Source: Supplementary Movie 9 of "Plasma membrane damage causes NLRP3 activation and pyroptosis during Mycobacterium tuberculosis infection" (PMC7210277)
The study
The authors infect human THP-1 macrophages and primary human monocytes and macrophages with Mycobacterium tuberculosis (Mtb), and use live imaging of single cells to study membrane damage, inflammasome activation and cell death.

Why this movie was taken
It follows phagosome integrity and the inflammasome adaptor ASC in the same living cell. THP-1 macrophages express Gal3-mRuby3 (magenta; galectin-3 binds glycosylated proteins normally confined to the inside of the phagosome, so it is used as a marker of ruptured phagosomes) and ASC-GFP (green; ASC gathers into a speck when an inflammasome assembles). The bacteria are Mtb-BFP (blue). Confocal time-lapse, two panels of apparently the same field: left magenta and blue, right green. The printed clock runs from 0.00 to 224.25 min; whether zero is the moment of infection is not stated. The methods give typical intervals of 30–45 s. Scale bar 10 µm.

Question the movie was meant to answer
Do the galectin-3 and ASC signals change in an infected cell, and if so where, when, and in what relation to the bacteria and to each other?

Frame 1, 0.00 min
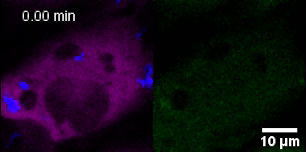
The cell is a THP-1 macrophage holding Mtb while its phagosomes and inflammasome still appear quiet. Macrophages normally enclose bacteria in a membrane whose inner face carries sugars that cytosolic galectin-3 cannot reach. In other work, Mtb uses its ESX-1 secretion system and the lipid PDIM to damage that membrane; galectin-3 then binds the exposed glycans. Such damage can also activate a sensor such as NLRP3, which drives dispersed ASC into a single speck that activates caspase-1, leading to IL-1β release and often pyroptosis. The experiment asks whether these two steps occur in one cell, where, and in what order.

For now Gal3-mRuby3 is spread through the cytosol, weaker in the large rounded region that is probably the nucleus and absent from several vacuoles. Bacteria lie beside a vacuole above the nucleus, in clumps at one end of the cell, and near its opposite edge, yet none has a clear galectin-3 coat, so no rupture is detectable in this optical section. ASC-GFP is faint and diffuse, without a speck; it shows the vacuoles as gaps but not an obvious nucleus, fitting resting ASC in both compartments. Intact phagosomes are likely but unproven: galectin-3 could miss small lesions, and bacteria already free in the cytosol might also lack a coat.

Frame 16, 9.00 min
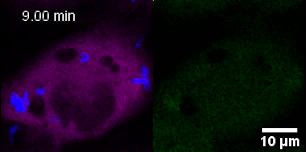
The macrophage is still moving and reshaping, but neither phagosome rupture nor inflammasome assembly is detectable. Gal3-mRuby3 remains diffuse, without a ring or patch on any bacteria, and ASC-GFP has formed no speck. A faint ASC-channel haze over the clump at one end of the cell was already there at the start and travels with the bacteria, so it could be bacterial autofluorescence or bleed-through and is not evidence of assembly.

The cell's pointed lower edge smooths out as the nucleus, the nearby vacuole and the end clump shift together by about 2 µm. The small bacterial group above that vacuole slides farther, toward the nucleus, and the upper group separates from its vacuole, fitting transport of bacterial compartments, probably along the cytoskeleton. The end clump gains a projecting rod after about 4.5 min; Mtb takes roughly a day to divide, so bacteria probably rotated into the optical section rather than grew.

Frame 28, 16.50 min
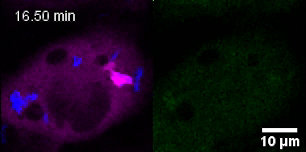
The macrophage's first detectable phagosome rupture occurs between 13.50 and 14.25 min, at the bacterial bundle projecting inward from the cell edge. Within one 45 s step, Gal3-mRuby3 goes from diffuse to a patch about 7 µm long over that bundle, then brightens through 16.50 min. Such speed fits existing cytosolic galectin-3 binding glycans suddenly exposed on damaged membrane, rather than new synthesis. The bacteria beside it at the edge stay uncoated, so the damage is local; they probably lie in a separate compartment, or outside the cell.

Between 15.75 and 16.50 min a weaker galectin-3 patch appears toward the two small vacuoles, where the nearer one had been; its gap vanishes from ASC-GFP at the same step. That vacuole may have been breached and filled with cytosol, perhaps after contact or fusion with the damaged phagosome, though collapse or movement out of the section could also hide it.

ASC-GFP stays diffuse without a speck, so rupture has not yet led to visible inflammasome assembly.

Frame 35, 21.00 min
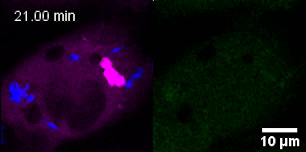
The damage spreads through the breached compartment, or more galectin-3 binds to what is already exposed. The weaker Gal3-mRuby3 patch beside the vacuole brightens from about 18 min until it matches and merges with the main one, giving a continuous coat about 10 µm long with roughly twice its area at 14.25 min. This supports a breach in the nearer vacuole rather than its simple loss from the section, and suggests that the two compartments were joined or failed in succession. The other vacuole, touching the coat, still excludes galectin-3, so its membrane probably holds.

Small Gal3 puncta also appear away from the bacteria, beside the nucleus from 18 min and near the upper cell edge soon after. They could be damaged endolysosomes or membrane fragments shed from the phagosome. Cytosolic Gal3 drops by about a fifth between 13.50 and 21.00 min while ASC-GFP in the same cytosol falls only about 5%. The coat has therefore probably drawn down a limited pool of free galectin-3; a focal shift would have dimmed both reporters.

Rods at the cell edge swing toward the coat but stay unlabelled, as do the other bacterial groups. ASC-GFP remains diffuse about 7 min after rupture, so expanding damage has not yet produced a visible speck.

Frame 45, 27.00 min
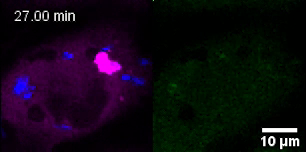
The macrophage is now repositioning and compacting the damaged compartment rather than rupturing new bacterial phagosomes. The galectin-3 coat shortens steadily from about 10 to 8 µm, thickens and, after 25.5 min, bends, as it moves about 3 µm with the adjoining vacuole toward the upper cell edge. Its area hardly changes, so the coated membrane is folding or rotating rather than being lost; cytoskeletal pulling or collapse of the leaky membrane could fold it this way. Mtb signal shows within its outer end, fitting bacteria still held in damaged membrane.

The neighbouring vacuole still excludes Gal3, and the rods at the cell edge swing past the coat and separate from it, uncoated, supporting a separate compartment. A small Gal3 punctum appears beside the upper rods from 25.5 min, perhaps a limited lesion or a passing damaged vesicle, but the rods gain no coat.

ASC-GFP remains largely diffuse. Two faint spots at 27 min coincide with uncoated bacteria, the end clump and the upper small group, so bacterial autofluorescence or bleed-through is likelier than a speck; nothing gathers at the ruptured compartment about 13 min after damage.

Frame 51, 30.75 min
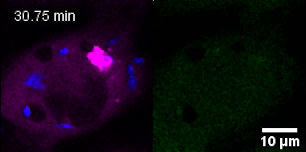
The macrophage is redistributing its bacteria, with no new rupture detectable. A small group splits from the end clump by 30.00 min and travels about 4 µm to the neighbouring vacuole while the rest shifts toward the nucleus. These opposing movements fit separate membrane compartments pulled along the cytoskeleton, perhaps by microtubule motors. No bacteria there gain Gal3, so separation need not mean escape, and contact with the vacuole does not establish fusion.

The damaged compartment moves about 2 µm inward and loses its bend, its coat still dense and Mtb signal clearer at the outer end. Small Gal3 puncta beside that end could be shed membrane or other damaged vesicles. The rods at the cell edge turn but stay uncoated.

ASC-GFP remains without a speck about 17 min after rupture. Faint haze accompanies the relocated group as well as the upper one, strengthening the bleed-through or autofluorescence reading; a broad haze at the coat is too weak to call ASC recruitment.

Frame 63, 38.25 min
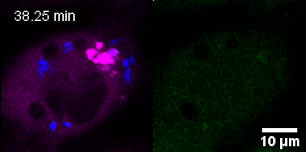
The damaged compartment is opening into separate lobes, a change in the existing wreckage rather than a new bacterial rupture. Its galectin-3 coat lengthens and grows ragged from about 33.75 min as small Gal3 puncta collect on its nuclear side. By 37.50 min, two rounded lobes stand apart from the main mass, which still overlaps Mtb signal at its outer end. Torn membrane may be fragmenting or unfolding, perhaps under cytoskeletal pull; damaged vesicles gathering there, or rotation through the section, could look similar. The neighbouring vacuole still excludes Gal3.

The small bacterial group leaves the lower vacuole by 32.25 min and reaches the bacteria at the lower cell edge, so that contact was brief and argues against fusion. The end clump moves about 5 µm toward the upper vacuole. Neither gains a galectin-3 coat, and nor do the edge rods.

ASC-GFP forms no speck about 24 min after rupture; its faint haze still tracks bacteria, including those in the coat.

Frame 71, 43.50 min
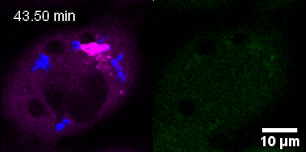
The macrophage is gathering the lobes of its damaged compartment back together, which weakens my earlier suggestion that the compartment was fragmenting for good. The inner Gal3 lobe stays partly separate until 41.25 min, then joins the main mass by 42.75 min as one flattened coat about 8 µm long. Cytoskeletal forces may be folding still-connected membrane, though rotation could also close the gap. The small outer lobe stands off at 40.50 min and is gone by 41.25 min, having rejoined or left the section.

Gal3 puncta become more numerous and spread along the nuclear side of the coat, fitting shed membrane or secondary damage to nearby endolysosomes. The upper bacterial group now touches the coat and the edge rods move about 2–3 µm inward, but neither becomes coated, so contact alone does not spread rupture here. The two lower groups meet, also unlabelled.

ASC-GFP forms no speck about 30 min after rupture; its faint patches still overlap bacteria and the coat.

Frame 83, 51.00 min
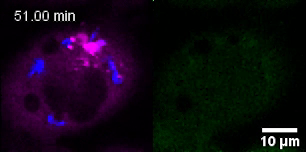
The damaged compartment is breaking up again, so the regathering I described at 43.50 min was temporary. Its Gal3 coat stretches an arm toward the upper bacterial group by 45.75 min. By 47.25 min that arm has separated into bright spots flanking those bacteria, while the main coat contracts to a compact mass. Its Mtb-containing outer lobe now shows less Gal3 relative to the bacterial signal. Damaged membrane has probably been pulled off and now clings to the upper bacteria; limited damage to their own phagosome is also possible, but they gain no complete coat.

At 51.00 min a weaker Gal3 patch appears where the neighbouring vacuole had excluded it. The vacuole may have begun to leak, but ASC-GFP still shows a gap there, so damaged membrane lying over it is equally plausible. A Gal3 punctum stays with the edge rods as they move, suggesting a small lesion or an attached damaged vesicle.

ASC-GFP still forms no speck about 37 min after the first rupture.

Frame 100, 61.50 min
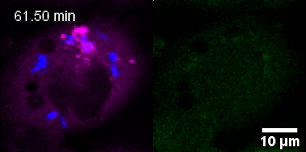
A second compartment joins the damage. The vacuole beside the coat, which earlier excluded galectin-3, is ringed by Gal3-mRuby3 from 52.50 min, with a clearly dimmer centre at 54.75–56.25 min. Galectin-3 has probably reached glycans inside a leaking vacuole membrane. ASC-GFP still shows a gap there through 61.50 min, so the lumen has not filled freely with cytosol; a small or resealed breach, or damaged membrane wrapped around an intact vacuole, would fit. By 60.00 min the ring is lopsided.

The first damaged compartment meanwhile loses Gal3 relative to its Mtb signal from about 54.75 min, as its bacteria swing toward the upper group. The upper bacteria change the other way: Gal3 over them climbs from about 57 min to roughly 1.6 times the cytosolic level by 61.50 min. They have probably picked up damaged membrane or suffered a limited breach of their own, since the edge rods gain none.

The Gal3 punctum on the edge rods leaves them after 56.25 min, favouring an attached vesicle over a lesion. A new vacuole that excludes both proteins appears beside the lower vacuole at about 58 min, formed or moved into the section.

ASC-GFP forms no speck about 48 min after first rupture.

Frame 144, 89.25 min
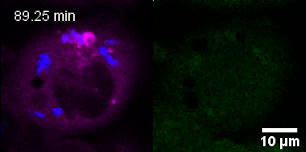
The macrophage sorts its damaged compartments apart: galectin-3 persists on the breached vacuole while the bacteria from the first rupture lose most of theirs. Vacuole and bacteria swing around one another, most closely overlapping at about 71–75 min. By 79.50 min a rounded Gal3-bright vacuole stands beside these bacteria, which now look more Mtb-rich. Damaged membrane was probably shed or cleared; an exit into the cytosol is possible but not shown. The upper bacteria carry nearly twice the cytosolic Gal3 at 64–72 min, a partial coat, before joining this cluster.

The Gal3-bright vacuole retains a gap in ASC-GFP through 89.25 min, which supports a small or resealed breach, or wrapped membrane. Two other vacuoles, one by the end clump and one by the lower bacteria, change slowly from about 65 min: Gal3 inside climbs from a third of the cytosolic level to nearly all of it in the first and about 60% in the second, while ASC-GFP stays near a tenth. A focal offset is unlikely, because the new dark vacuole between them excludes both proteins. ASC and galectin-3 fusions are of similar size, so an open hole should admit both; fusion with Gal3-laden vesicles, or acid that quenches GFP but spares a red protein (PMC11864615), fits better.

Perinuclear Gal3 puncta persist, and one stays beside the edge bacteria from about 71 min. ASC forms no speck about 75 min after first rupture, so this extensive damage has not visibly triggered an inflammasome.

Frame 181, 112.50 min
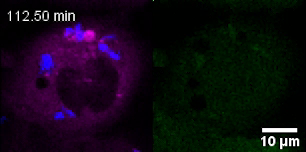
The macrophage settles into a slower phase, holding its damaged compartments largely in place with no new phagosome rupture detectable. The breached vacuole stays about 4 µm across and strongly Gal3-positive, pressed against the bacteria of the first rupture. Its dim centre, still visible at 101.25 min, becomes less distinct by 112.50 min. ASC-GFP keeps a gap there, so galectin-3 over the top of the vacuole is as plausible as filling of its lumen.

The slow exchange in the two other vacuoles continues. Gal3 inside the one by the end clump reaches the cytosolic level at about 96 min, and the one by the lower bacteria climbs to about 90% by 112.50 min, both still almost empty of ASC-GFP. Such a gradual rise over many minutes contrasts with the one-step coating of the first bacteria and fits vesicle delivery or a very restricted leak rather than rupture.

The adjoining bacteria keep only patchy Gal3, consistent with remnants of damaged membrane. The perinuclear puncta shift and become less conspicuous by 112.50 min, perhaps through clearance by lysophagy or movement out of the section. A small punctum sits between the end clump and the dark vacuole from about 105 min, but the clump gains no coat and that vacuole still excludes Gal3. The lower bacterial groups join, also unlabelled.

ASC-GFP remains without a speck about 99 min after first rupture, so persistent galectin-3-marked damage is still not sufficient here for visible inflammasome assembly.

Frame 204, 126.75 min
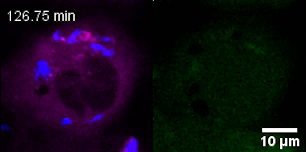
The macrophage is separating two bacterial groups that had clustered, leaving the galectin-3-marked vacuole beside only one of them. The outer group that moves off is the former upper group, recognisable by its unchanged size; the bacteria of the first rupture stay against the vacuole. A small Gal3 punctum lies by the outer group from about 117 min and between the two by 126.75 min. This fits a remnant of damaged membrane still attached to, or tethered between, bacteria that now carry little other Gal3.

The breached vacuole dims, and its darker centre shows again by 123.75 min, while ASC-GFP keeps a gap there. This favours galectin-3 on the membrane over the lumen filling I considered at 112.50 min; the dimming could reflect slow clearance or focus. The vacuole between the end clump and the outer bacteria now passes the cytosolic Gal3 level, reaching about 1.3 times it by 126.75 min over a persistent ASC gap.

The two lower groups part between 117 and 120 min and then stay roughly 5–8 µm apart, so they had only been touching. They, the end clump and the edge rods gain no coat, though a Gal3 punctum remains beside the clump.

ASC-GFP forms no speck about 113 min after first rupture; its faint streak follows the edge rods, again fitting bleed-through or autofluorescence.

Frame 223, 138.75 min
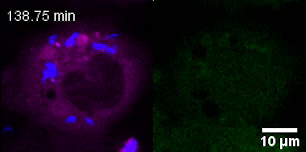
A further compartment now stands out with galectin-3: the vacuole between the end clump and the outer bacteria. Gal3-mRuby3 there has been climbing since about 65 min; it is about 1.3 times the cytosolic level at 127 min and about 1.5 times by 132–139 min, as a rounded patch about 4 µm wide over a clear ASC-GFP gap. The vacuole by the lower bacteria follows, passing the cytosolic level at about 132 min. Accumulation above cytosol means that galectin-3 is being bound, delivered or retained there, not merely equilibrating. A leak wide enough for galectin-3 should also admit the similarly sized ASC fusion, so acid quenching of GFP, or delivery of galectin-3 with shed membrane to an intact lysosome, is at least as likely as a breach with glycan binding. No bacteria are visible inside, so any damage need not be direct.

The first breached vacuole goes from a ring at 132 min to a more even disc, still excluding ASC. The punctum by the outer bacteria slips off them by 136.50 min, fitting a detachable membrane remnant.

The lower groups drift back together, touch at 130.50 min, part by about 7 µm and nearly meet again at 136.50 min, so they move independently. No further bacterial group gains a coat, and ASC forms no speck about 125 min after first rupture.

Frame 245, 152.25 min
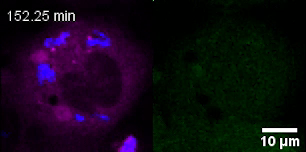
The vacuole near the lower bacterial group now becomes conspicuous with galectin-3, again without visible bacteria inside. Gal3-mRuby3 there is already about 1.2 times the cytosolic level at 138.75 min, after a slow climb from about 65 min, and reaches about 1.7 times by 152.25 min, as a rounded patch about 4 µm wide over a persistent ASC-GFP gap. The vacuole at the end clump rises to about 1.8 times with the same mismatch. Both have thus gone over some 80 min from excluding galectin-3 to concentrating it without ever admitting visible ASC. A restricted leak with glycan binding remains possible, but lysosomes receiving Gal3-laden membrane, with GFP quenched by acid, explain the lasting ASC gap more simply. The dark vacuole between them still excludes both proteins, so the change is selective.

The first breached vacuole shows a ring again at 143–145.5 min, then disappears by 147.75 min along with its ASC gap; it probably left the section or collapsed. The outer bacteria rejoin those of the first rupture, and the edge rods meet the upper rods, with a Gal3 punctum but no coat.

ASC-GFP forms no speck about 139 min after first rupture; its faint patch matches the end clump.

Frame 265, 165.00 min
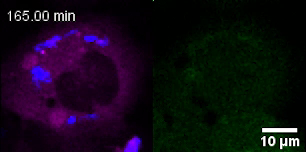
The macrophage enters another quiet stretch of damage and then abruptly changes shape, without a new rupture. Both late-labelled vacuoles keep Gal3-mRuby3 above cytosolic level over persistent ASC-GFP gaps, so neither visibly goes on to admit ASC. This fits a limited leak or slow lysosomal build-up of the stable mRuby3 better than full collapse. The dark vacuole between them still excludes both proteins.

Little moves until 162.75 min; by 165.00 min the cytosol on the end-clump side looks broader and sharper-edged, and the vacuoles and bacteria there shift by about 1–2 µm. The cell is probably spreading that way by actin-driven protrusion, though a focal shift could contribute. Over the same step the loop of upper bacteria disappears and a thin strand appears nearer the first-rupture bacteria, which suggests a bundle swinging or unfolding along the membrane. Gal3 puncta stay beside these groups, but no new coat forms.

ASC-GFP forms no speck about 151 min after first rupture; its faint patch still travels with the end clump.

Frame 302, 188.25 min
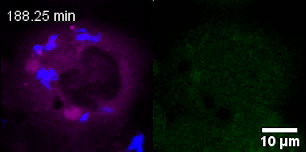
The macrophage draws in the side it had extended, while its existing damage persists without a new bacterial rupture. The broad cytosol beyond the end clump dims and loses its sharp edge by about 172 min; the lower vacuole and adjoining bacteria slide roughly 3–4 µm along the nucleus by 188.25 min. I called the earlier change spreading, but it was short-lived: a brief protrusion that withdrew or thinned, or partly a focal shift.

Both late-labelled vacuoles keep Gal3-mRuby3 over ASC-GFP gaps, and the lower one becomes more compact and reaches about twice the cytosolic level. They hold their shape while still excluding ASC, which again favours lysosomal mRuby3 build-up or very limited leakage over collapse. The outer bacterial group starts to part from the first-rupture bacteria by 184.50 min, with a Gal3 punctum still attached but no renewed coat.

Bacteria outside this cell, perhaps in a neighbour, lose most of their Gal3 overlap between 176.25 and 180.75 min, through membrane shedding or focus.

ASC-GFP forms no speck about 174 min after first rupture.

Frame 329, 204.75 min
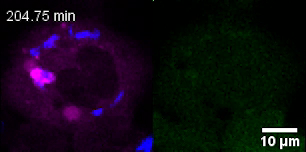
The macrophage suffers a second major rupture of a bacterial phagosome, at the end clump, the largest bacterial group in this cell. These bacteria remain uncoated through 201.75 min, but one step later, at 202.50 min, Gal3-mRuby3 covers most of the clump, about 7 µm across. Their glycans were therefore probably still sealed inside a phagosome about three hours after the first rupture, which argues against the clump having already been free in the cytosol. Sudden galectin-3 binding again contrasts with the slow rise in the two late-labelled vacuoles.

By 204.75 min the coat is uneven, densest beside the adjoining vacuole, with more Mtb signal showing toward the nucleus. Membrane may be gathering or peeling back, or the clump rotating. Cytosolic Gal3 falls about 14% from 201.75 min and cytosolic ASC about 7%, and the dark vacuole blurs in both channels, so a focal shift probably adds to depletion by recruitment. Other bacteria stay uncoated, although the lower groups move about 4–5 µm around the nucleus.

ASC-GFP forms no speck within the first few minutes; its faint patch at the clump preceded the rupture.

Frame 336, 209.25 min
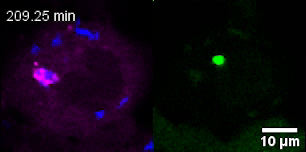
The macrophage assembles an inflammasome: between 204.75 and 205.50 min, about 2–4 min after the end clump became coated, ASC-GFP condenses into one speck. ASC appears to polymerise from its existing pool, because the speck grows rapidly until about 207 min while this cell's diffuse ASC drains away, with a faint nuclear remainder slightly later; neighbouring cells keep theirs. The speck sits beside the nucleus, about 7 µm from the ruptured clump, so ASC does not coat the bacteria. NLRP3-driven ASC typically gathers into a single perinuclear speck (PMC10636019), so its position need not mark the damage. A signal must therefore probably pass from damaged membrane to the sensor; potassium loss is one known NLRP3 trigger, although raising extracellular potassium did not block Mtb-induced death in one THP-1 study (PMC3257557). The close timing favours this larger rupture as trigger over the first, though cumulative or unseen plasma-membrane damage could contribute.

Faint ASC-channel patches still outline bacteria after depletion, supporting bleed-through or autofluorescence.

Both Gal3-filled vacuoles disappear, one by 208.50 and the other by 209.25 min, as the nuclear boundary blurs. Early pyroptotic swelling could lift them from focus, but cytosolic Gal3 remains, so lysis is not evident.

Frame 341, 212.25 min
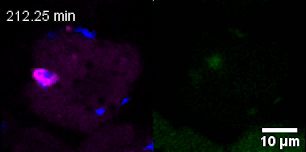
The macrophage is entering a rapid, probably pyroptotic collapse about 4–7 min after ASC assembly. Its edge beyond the ruptured clump retracts by roughly 6–8 µm in three minutes, leaving the galectin-3-coated bacteria almost in place at the margin, while a rounded, bleb-like bulge forms on the opposite side from 210.00 min. Loss of adhesion and cytoskeletal control probably drives this. The shrinking outline weakens my suggestion of simple swelling, unless the cell is rounding out of the section.

The nucleus loses contrast in Gal3-mRuby3, and small dark vacuoles emerge near it, through nuclear leakage or a change in the level sampled. Cytosolic Gal3 dims slightly but remains, so gross lysis has not occurred; smaller gasdermin pores could be open without releasing it quickly.

The ASC speck stays bright through 210.75 min, then blurs and fades by 212.25 min. Because diffuse ASC does not return, it has probably left focus rather than disassembled. No other bacteria gain a coat.

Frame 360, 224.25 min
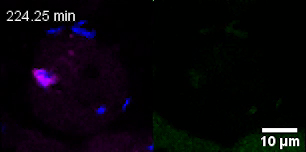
The macrophage is probably completing pyroptosis: it has rounded into a nearly motionless disc and is losing its soluble contents. The bulge draws in by about 214.50 min, leaving a smooth outline roughly 28 µm across, and cytosolic Gal3-mRuby3 then fades steadily, by about 45% from 213.00 to 224.25 min while neighbouring cells hold theirs. Bleaching therefore does not explain the loss, though a change of level within this rounded cell could contribute. It fits leakage through a failing plasma membrane, after gasdermin pores or NINJ1-driven rupture known from other work, although no dye tests permeability here. In another infected THP-1 cell of this study, the membrane-impermeant dye DRAQ7 entered about 5 min after the speck and the cell ballooned; here the outline shrinks and then holds, so ballooning is not seen in this section.

Gal3 stays concentrated on the ruptured clump, dimming by about a quarter, as expected if glycan binding anchors it while free protein escapes. The bacteria barely move, so active transport has probably stopped, and no other group gains a coat.

The ASC speck broadens and fades almost completely by about 218 min without diffuse ASC returning, consistent with drifting out of focus. The movie therefore shows local rupture, then ASC assembly, then collapse, but does not by itself prove causation.

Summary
The macrophage confines Mtb behind membranes whose inner glycans galectin-3 cannot reach. A breach lets cytosolic Gal3-mRuby3 bind there. Damage can also activate a sensor that drives dispersed ASC into an inflammasome speck.

The first bacterial compartment ruptures at 13.50–14.25 min and gains a dense Gal3 coat, while cytosolic Gal3 falls by about a fifth. Its membrane spreads, folds and sheds pieces; a neighbouring vacuole is ringed by Gal3 from 52.50 min, and the nearby upper bacteria gain a partial coat from about 57 min. By about 80–90 min the first-rupture bacteria have lost most of their coat while the vacuole keeps its label. Two more vacuoles slowly gain Gal3 from about 65 min, clearly exceeding cytosol by about 127 and 139 min. Through all this ASC stays diffuse and the cell keeps moving its bacteria.

The largest clump is abruptly coated between 201.75 and 202.50 min. ASC condenses into one speck at 204.75–205.50 min, depleting the diffuse pool. The cell edge retracts by 212.25 min, then the cell rounds and loses soluble Gal3 through 224.25 min while its neighbours do not, probably by pyroptosis.

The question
Yes, both signals change. Gal3 concentrates directly on bacteria at 14.25 and 202.50 min, while the other groups stay uncoated at those moments; only the upper group gains a slower, partial coat. ASC responds later and elsewhere: one speck appears by 205.50 min beside the nucleus, about 7 µm from the newly coated clump. It follows the second rupture by about 2–4 min but the first by about 191 min.

The movie answers where, when and in what order clearly for this cell. It answers cause only partly: one cell in one optical section shows no intervention, and cumulative damage could contribute. Faint ASC-channel patches on bacteria are probably bleed-through or autofluorescence, since they outlast ASC depletion.

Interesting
First, the macrophage tolerates one rupture for about three hours, then responds within minutes to another. The visible coats are of similar order, about 7 µm long at onset, so coat size in one section does not explain the difference; membrane repair, contact with the plasma membrane or slow priming could. The contrast is clear, but its cause is uncertain. Tests: relate coat volume to speck timing across many cells, block ESCRT repair, and image potassium.

Second, the first-rupture bacteria lose their coat while the adjoining vacuole stays labelled. Damaged membrane may be shed or cleared, perhaps freeing bacteria into the cytosol. In another cell of this study, LC3B gathers on a Gal3-coated bacterial clump within about 5 min and pieces stream away, so autophagy proteins could take part here. Coat loss is fairly certain; exit is not. Tests: three-dimensional imaging with LC3 and a phagosome-membrane marker, then correlative electron microscopy.

Third, two vacuoles without visible bacteria slowly go from excluding Gal3 to holding about twice the cytosolic level, yet ASC-GFP inside stays near a tenth of it, and both vanish from view soon after speck assembly. Since the two fusion proteins are similar in size, lysosomes receiving Gal3-laden membrane, with GFP quenched by acid while the red protein survives (PMC11864615 describes this for red–green reporters), explain the mismatch better than an open leak. The change is clear; confidence in the cause is moderate. Tests: swap the fluorophores, use pH and lysosome dyes, image in three dimensions, and compare uninfected cells.

